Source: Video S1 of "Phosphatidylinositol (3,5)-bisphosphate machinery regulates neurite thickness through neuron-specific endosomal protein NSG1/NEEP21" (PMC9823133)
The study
The authors use cultured neurons and neuron-like cell lines to ask how the signalling lipid PtdIns(3,5)P2, made by the PIKfyve/Vac14/Fig4 complex, and the neuron-specific membrane protein NSG1 (NEEP21), previously reported on endosomes, relate to each other and to the shape of neurites.

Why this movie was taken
It is part of the basic description of where tagged NSG1 is found in living cells, without inhibitor treatment. CAD cells, a mouse catecholaminergic neuronal line that grows neurites when serum is withdrawn, were transfected with mCherry-NSG1 and differentiated for 24 hours. There is one panel and one channel, shown in grey: brighter means more mCherry-NSG1. No other marker labels the cell outline, soma or neurites. Live confocal imaging, one frame every 10 s; the printed clock (min:s) runs from 00:00 to 05:00. Playback is 7 frames per second, and the file may contain repeated frames. Scale bar 10 µm.

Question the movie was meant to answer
How is mCherry-NSG1 distributed in a living differentiated CAD cell, and does that distribution change over a few minutes, and if so how and where?

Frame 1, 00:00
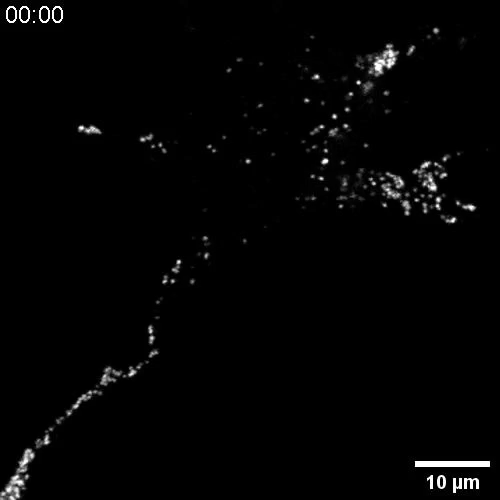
The CAD cell carries mCherry-NSG1 almost entirely on discrete membrane compartments, with little diffuse or continuous surface signal at this display contrast. NSG1 is a small transmembrane protein, placed by earlier work on endosomes of neurons, where it takes part in receptor sorting and recycling. Such carriers normally bud, fuse and mature, and kinesin and dynein haul them along microtubules between soma and neurites. PtdIns(3,5)P2, made by PIKfyve on late endosomes and lysosomes, helps control that membrane traffic. With no inhibitor present, this recording asks where NSG1 resides at baseline and how far its compartments move within five minutes.

At the start, NSG1 is unevenly shared out. Scattered single puncta occupy a broad central region, probably the soma, although no marker outlines it. Puncta line up in near single file along a thin neurite at least 40 µm long, then crowd together where it widens before leaving the field. Other dense groups lie at the cell's opposite side and in a short outlying patch, probably within further processes or their tips. Peripheral accumulation could reflect outward delivery, local retention or simply greater thickness in the focal plane. One frame cannot separate these, nor show which puncta are mobile or whether each is an endosome.

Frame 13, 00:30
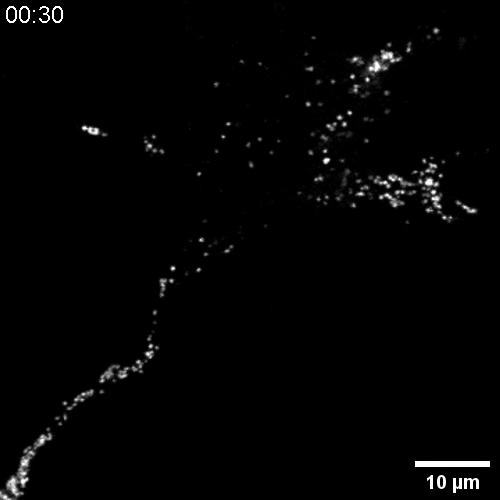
The NSG1 compartments are reshuffled within their neighbourhoods while the cell keeps nearly the same overall distribution, which suggests mostly short, slow displacements with some locally retained members. In the sparse probable soma, about 60% of puncta have a counterpart within roughly 0.5 µm in the next image, against some 12% expected by chance. The bright central punctum shifts by under 0.3 µm in 30 s, so it is probably tethered or confined.

In the two dense groups opposite the long neurite, clumps loosen and regroup into separate puncta without the groups dispersing. Along that neurite, puncta on the soma side of the sharp bend thin out over 20 s while the bend becomes more crowded; by 00:30 that stretch is starting to refill. This fits short outward movement along microtubules, although the neurite sliding as a whole would look similar. Carriers running at about 1 µm/s, as reported elsewhere, would cover 10 µm between images and could be missed. Movement through the focal plane could also make puncta appear or vanish, and nothing here demonstrates fusion or fission.

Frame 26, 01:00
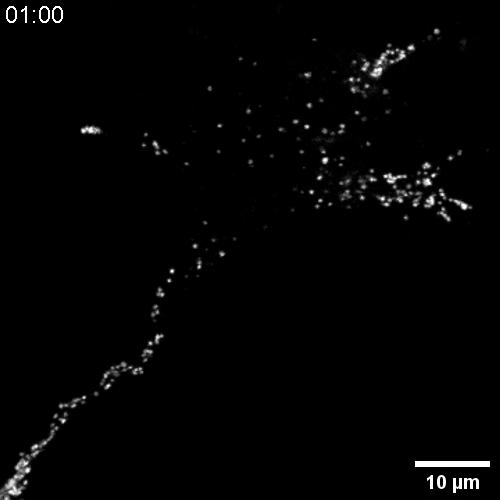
NSG1 compartments keep trafficking locally while the cell's overall pattern holds, and some now occupy the fine branches of the right-hand dense group. A row of puncta briefly links that group to its outermost branch by 00:40. By 00:50 two clear puncta lie along a second branch, where only a faint one had been, and both are still there at 01:00. Short motor-driven runs into thin, probably filopodium-like branches would explain this, but a branch swinging into focus would look the same.

Along the long neurite, the crowd near the soma-side bend thins by about a third and puncta spread into the sparse stretch beyond it, whose signal roughly triples. One carrier can be followed creeping outward about 1.3 µm in 30 s, while another at the same bend does not move. Some carriers therefore leave such sites slowly and others stay. The refilling supports outward supply from the soma side, although carriers returning from the crowded sharp bend could contribute.

The bright central punctum has now stayed put for 30 s more while neighbours rearranged, supporting confinement of that compartment.

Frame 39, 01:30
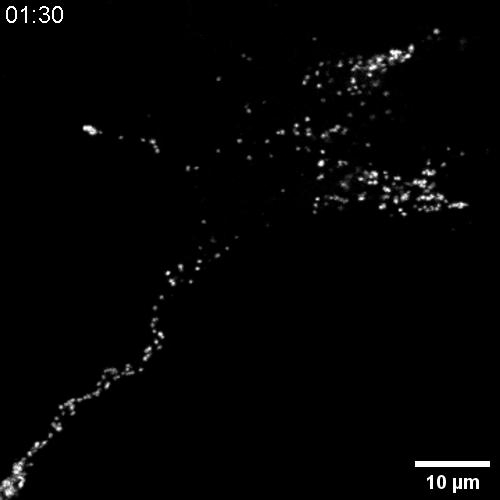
NSG1 compartments are exchanging between the peripheral groups and their surroundings, so these groups look like leaky reservoirs rather than fixed deposits. The clearest change is beside the upper dense group: between 01:10 and 01:30, a loose fan of puncta fills several micrometres on its soma side, while the group's distal core stays crowded. Inward transport from that core could supply them, but so could carriers arriving from the soma or another focal plane.

A thin trail of puncta now reaches from the outlying patch toward the cell body, strengthening the view that this patch occupies the end of a thin process. In the right-hand group, the lower distal prong loses its puncta while its neighbour keeps them, through carrier withdrawal or movement of the branch itself. Puncta also gather where the long neurite begins, and a new row of them forms in the probable soma between the bright central punctum and the upper group.

That central punctum steps about 1.4 µm by 01:20, then comes back roughly 0.6 µm, so it is confined but not rigidly tethered.

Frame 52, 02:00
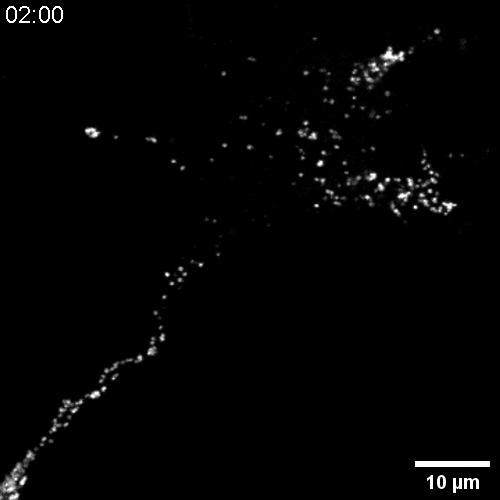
The NSG1 compartments keep being redistributed within the cell's outlying regions. The loose fan beside the upper group loses its outermost puncta by 01:40, but many of those closer to the group remain and only partly thin through 02:00, when the whole fan carries a little over half its peak signal. This gradual decline, from the far edge inward, leaves the source and fate of the carriers open: they may have moved on toward the soma, drawn back to the group or left the focal plane.

In the right-hand group, the bright distal prong ends about 1.5 µm closer to the soma by 02:00, and a separate row of puncta now extends several micrometres from the group's upper edge. Carriers may be leaving one branch and entering another, but retraction or swinging of the branches themselves would look similar without a membrane marker.

Along the long neurite, the row of puncta past the sharp bend follows a slightly different line, so some of the apparent traffic may be movement of the neurite itself. At the bend, one bright spot has hardly moved since 00:50, so not all carriers pass through. The bright central punctum remains nearly stationary, further supporting its confinement.

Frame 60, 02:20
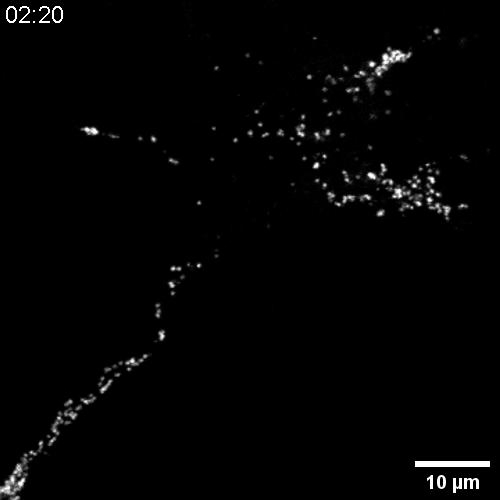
The NSG1 compartments keep shuttling over short distances, and the clearest redistribution is now in the upper group. Its distal core gains about 40% in signal and becomes a denser, narrow band by 02:20, while the loose puncta on its soma side stay about as numerous. The core is therefore not clearly filled from those loose puncta; carriers may have come from within the band or from another focal plane.

In the right-hand group, the row on the upper edge shortens by 02:10. One punctum appears beyond the distal prong then, and a short pair lies there, about 2 µm out, by 02:20. My earlier retraction reading is therefore weaker: that branch probably persisted while its carriers moved. On the group's lower soma side, puncta fall into a single file about 5 µm long, perhaps along a shared track.

Along the long neurite, the crowd at the sharp bend clears while puncta beyond it form two roughly parallel files. One bright spot nevertheless stays at the bend, as it has for well over a minute, so pausing there is brief for some carriers and prolonged for others. The bright central punctum shifts by barely half a micrometre.

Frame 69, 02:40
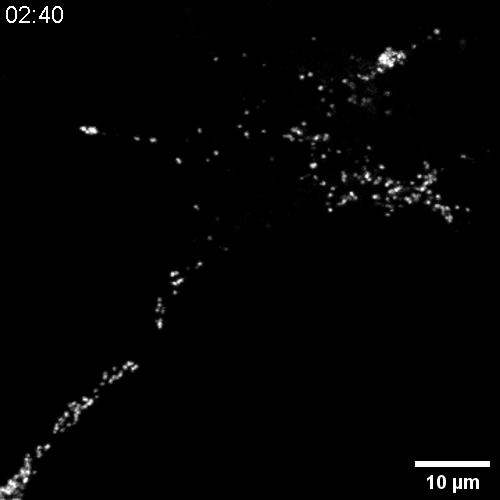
The NSG1 compartments along the long neurite draw into separate clusters, consistent with carriers that run briefly, then pause together. The file beyond the sharp bend is nearly continuous at 02:30. By 02:40 the empty stretch at the bend has widened from about 3–4 to 6 µm, and another gap has opened farther out. The bright spot that had stayed at the bend creeps about 1.5 µm toward the soma from 02:20 to 02:40, while puncta beyond the bend sit farther away, so the stretch empties in both directions. The neurite sliding or dipping out of focus there could add to this.

The upper group's narrow band rounds up toward a compact cluster by 02:40, and the loose puncta on its soma side now thin out. Carriers joining the core would explain both, but its signal does not rise, so departure or loss of focus is as likely. In the right-hand group, the single file breaks up by 02:30, so any shared track was used only briefly. Its distal prong stays populated, and the pair beyond it separates, supporting persistence of that branch. The bright central punctum again moves less than half a micrometre.

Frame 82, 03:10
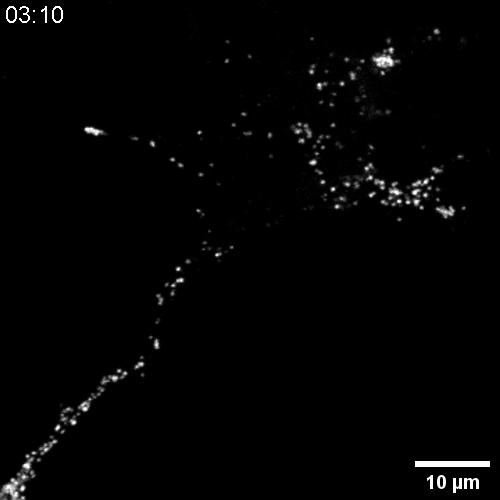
The NSG1 compartments move back into the stretches of the long neurite they had vacated, so the gaps at 02:40 were brief lulls rather than barriers to transport. At the sharp bend, direction can for once be read: the same bright spot, stretched into a close pair, advances outward about 2.7 µm between 02:40 and 03:10, at roughly 0.1 µm/s. Puncta from beyond the bend also edge back toward it, narrowing the empty stretch from about 6 to under 3 µm. So slow a creep could be hesitant motor-driven movement of a paused cluster, or sliding of the neurite's contents as a whole. Farther out, separate clusters spread into a nearly continuous file.

The distal prong of the right-hand group does the opposite: its elongated puncta gather by 03:00 into a compact cluster separated from the group and still so at 03:10. Carriers probably pause together there, perhaps in a small swelling or tip, although fusion cannot be judged. From the upper group, a row of puncta reaches toward the soma at 02:50, then breaks up by 03:10 while the core persists, consistent with short-lived exchange. The bright central punctum stays confined while the cluster beside it disperses.

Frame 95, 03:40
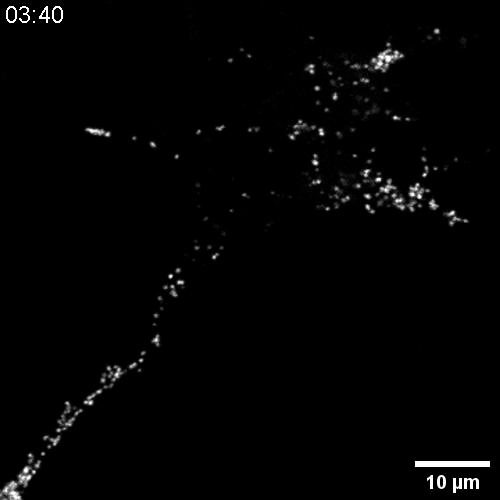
The NSG1 compartments loosen where they were most tightly packed, showing that these peripheral stores consist largely of separate carriers. The upper group's compact core lengthens from under 4 to about 5 µm by 03:40, and single puncta can be picked out in it. This argues against wholesale fusion, though a small focus shift could also sharpen it.

In the right-hand group, most of the diagonal row on the upper edge gives way to a nearly perpendicular file, clearest at 03:30 and still present at 03:40. A few puncta stay on the diagonal at the same time, and the two lines meet at a fork. These are therefore probably two branches filled to different degrees rather than one branch that swung. The distal prong also opens up, so its clustering at 03:10 was a pause. Between the two groups, a bright punctum shifts about 1 µm outward by 03:40, with another beyond it, perhaps in a further thin process.

Along the long neurite, puncta form wider clusters joined by thin files, possibly at varicosities, while the bright pair stays at the sharp bend. The bright central punctum remains confined.

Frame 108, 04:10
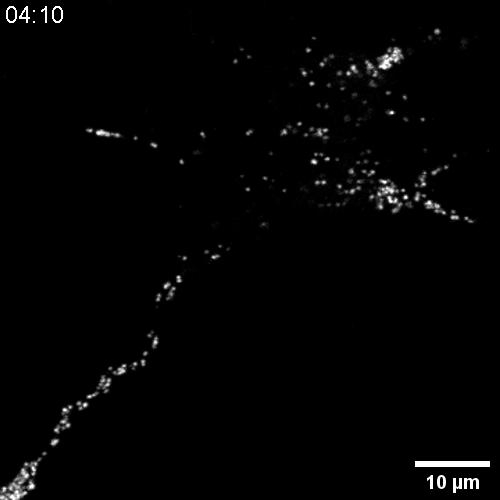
The NSG1 compartments line up along the fine branches of the right-hand group, consistent with carriers spreading from local stores onto narrow tracks. The upper perpendicular file joins the group's edge by 03:50–04:00, and by 04:10 puncta fill the diagonal row again while the file has thinned. Both lines carry puncta at 04:00, which supports separate, persistent branches that carriers enter and leave. The cluster at the base of the distal prong keeps growing throughout and by 04:10 has opened, with the prong's other clusters, into a single file.

Between the two peripheral groups, the bright punctum slips back, but by 04:00 a third one lies about 2 µm beyond the former outermost and stays, strengthening the case for a thin process there. The upper group's band recompacts by 04:00, so its loosening was brief, while puncta collect on its soma side. In the outlying patch, NSG1 stretches about 1.3 µm toward the soma while its outer end hardly moves, to a length of some 4.4 µm.

Along the long neurite, the wide clusters narrow into files, which weakens my varicosity suggestion. A gap of about 4 µm reopens before the bend, behind the bright pair that has now held there for a minute. The bright central punctum stays confined.

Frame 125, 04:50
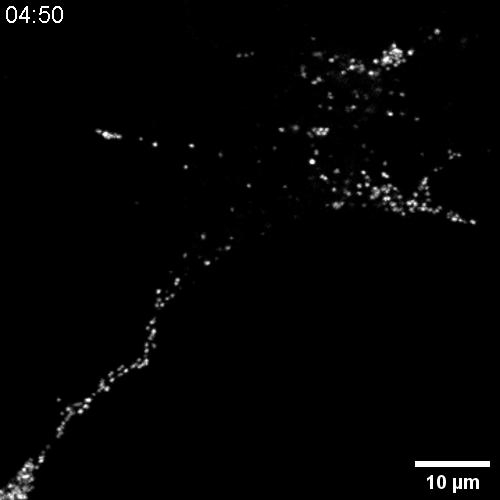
The NSG1 compartments reconnect regions that had been separate, consistent with local stores lying along a shared transport route. In the right-hand group, the crowded core spreads toward the distal prong, and by 04:30 puncta bridge the gap between them; at 04:50 they form an almost continuous lower row. The diagonal row loses its middle, but a small cluster gathers at its far end from 04:30 onward and lies about 5 µm beyond the remaining file by 04:50. That favours carriers redistributing along a branch that stays in place.

Along the long neurite, puncta refill the gap before the bend by 04:20 and it stays filled, so that emptying was again brief. Part of the refill is the bright pair itself, which creeps a little over 1 µm back toward the soma by 04:50, so this cluster moves slowly both ways. The outlying patch shortens again as its outer end shifts about 1.1 µm toward the soma by 04:30 while its soma-side end holds. Stretching first and following afterwards would fit cargo advancing inward, or a thin process retracting.

The bright central punctum stays confined and looks rounder. Its signal recovers only toward the level it had at the start, after a dip around 03:50, so refocusing is enough to explain the change.

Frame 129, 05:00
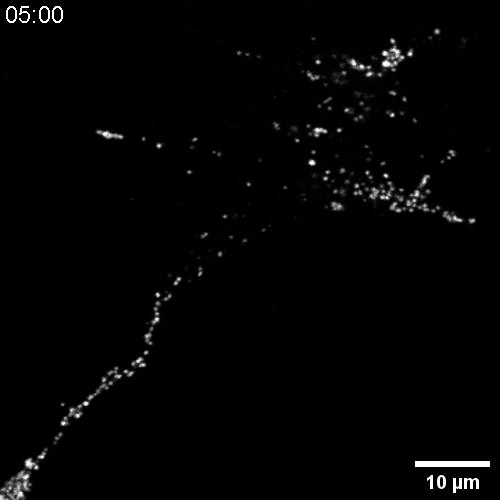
The NSG1 compartments end the recording still reshuffling locally within an almost unchanged cell-wide pattern: a largely punctate pool, with mobile carriers and locally retained stores. Along the long neurite, puncta now form a thin file through the sparse stretch beyond the sharp bend and partly fill the gap before the distal widening, again fitting short runs between pauses. In the right-hand group, the small far-end cluster and the distal prong stay populated, supporting persistent branches. The outlying patch finishes about 2.7 µm nearer the soma than it began, the one store that has clearly relocated.

In the probable soma, a short streak about 1 µm long appears where there were only round puncta. It could be a tubular endosome or a carrier moving while being scanned; one frame cannot tell. The bright central punctum stays in place.

Over five minutes, NSG1 shows local exchange with little net relocation. Where puncta are sparse, most moves are short and slow enough to follow, and they go both ways; within the dense groups, 10 s sampling leaves direction unresolved, and compartment identity needs other markers.

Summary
NSG1 in this CAD cell rides on many small membrane compartments, with little diffuse signal. By earlier work these are probably endosomes, moved along microtubules by kinesin and dynein. In hippocampal dendrites, NSG1 sits on both stationary and bidirectionally moving endosomes and passes through Rab7 late endosomes toward lysosomes [PMC5585371]. The cell keeps dense stores in its upper and right-hand peripheral groups, an outlying patch and the distal widening of the long neurite, while scattered compartments occupy the probable soma. Compartments shift at almost every 10 s step, mostly by under about half a micrometre, yet this layout lasts from 00:00 to 05:00.

Along the long neurite, a bright spot at the sharp bend stays from 00:50 to 02:20, withdraws about 1.5 µm toward the soma by 02:40, advances about 2.7 µm by 03:10, holds for a minute and drifts back by 04:50. The gaps beside it open and close accordingly, and a thin file crosses the bend at 05:00. The upper group sheds a loose fan at 01:30, is compact from 02:50 to 03:30, loosens at 03:40 and recompacts by 04:00. In the right-hand group, carriers repeatedly fill and leave fine branches. The bright central compartment makes one step of 1.4 µm and otherwise small ones, ending nearly 2 µm from its start, so it is slow rather than fixed.

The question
Partly answered. mCherry-NSG1 is punctate throughout, sparse in the probable soma and concentrated in neurites and peripheral groups; 00:00 and 05:00 show nearly the same cell-wide pattern. Local distribution clearly changes within tens of seconds: the neurite empties at its bend by 02:40 and has largely refilled by 03:20, the upper group's soma-side fan peaks at 01:30 and has lost about half its signal by 02:40, and the right-hand branches are rearranged between 02:40, 03:40 and 05:00. Slow movement is readable where puncta are sparse: about 0.1 µm/s at the bend, in both directions. Unresolved are direction within the dense groups and any fast runs, which 10 s sampling would miss; compartment type and soma boundary, because no other marker is present; and generality, because this is one cell.

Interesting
1. The outlying patch ends about 2.7 µm nearer the soma, mostly after 03:10. It first stretches on its soma side, to about 4.4 µm at 04:10, and then its outer end follows; the puncta just inside it also shift about 1–2 µm inward. A stationary punctum beyond the upper group argues against stage drift. The process may be retracting, or its cargo moving together. Movement: sure; cause: unsure. A membrane marker would distinguish them.

2. NSG1 puncta repeatedly widen into clusters or double files at similar places beyond the bend (01:30, 02:40, 03:40, 05:00), reviving my varicosity idea, and the soma-side bend is never empty. These may be swellings or microtubule junctions where carriers pause. Moderately sure. Test with microtubule and membrane labels at one frame per second or faster.

3. The bright central compartment mostly creeps while others nearby come and go, so NSG1 may occupy compartments of differing mobility, perhaps early carriers versus a larger late endosome or lysosome. Mobility difference: moderately sure, because many neighbours also move slowly; identity: a guess. Test with Rab5, Rab7, Rab11 and LAMP1 markers, and a PtdIns(3,5)P2 probe, with fast volumetric tracking.

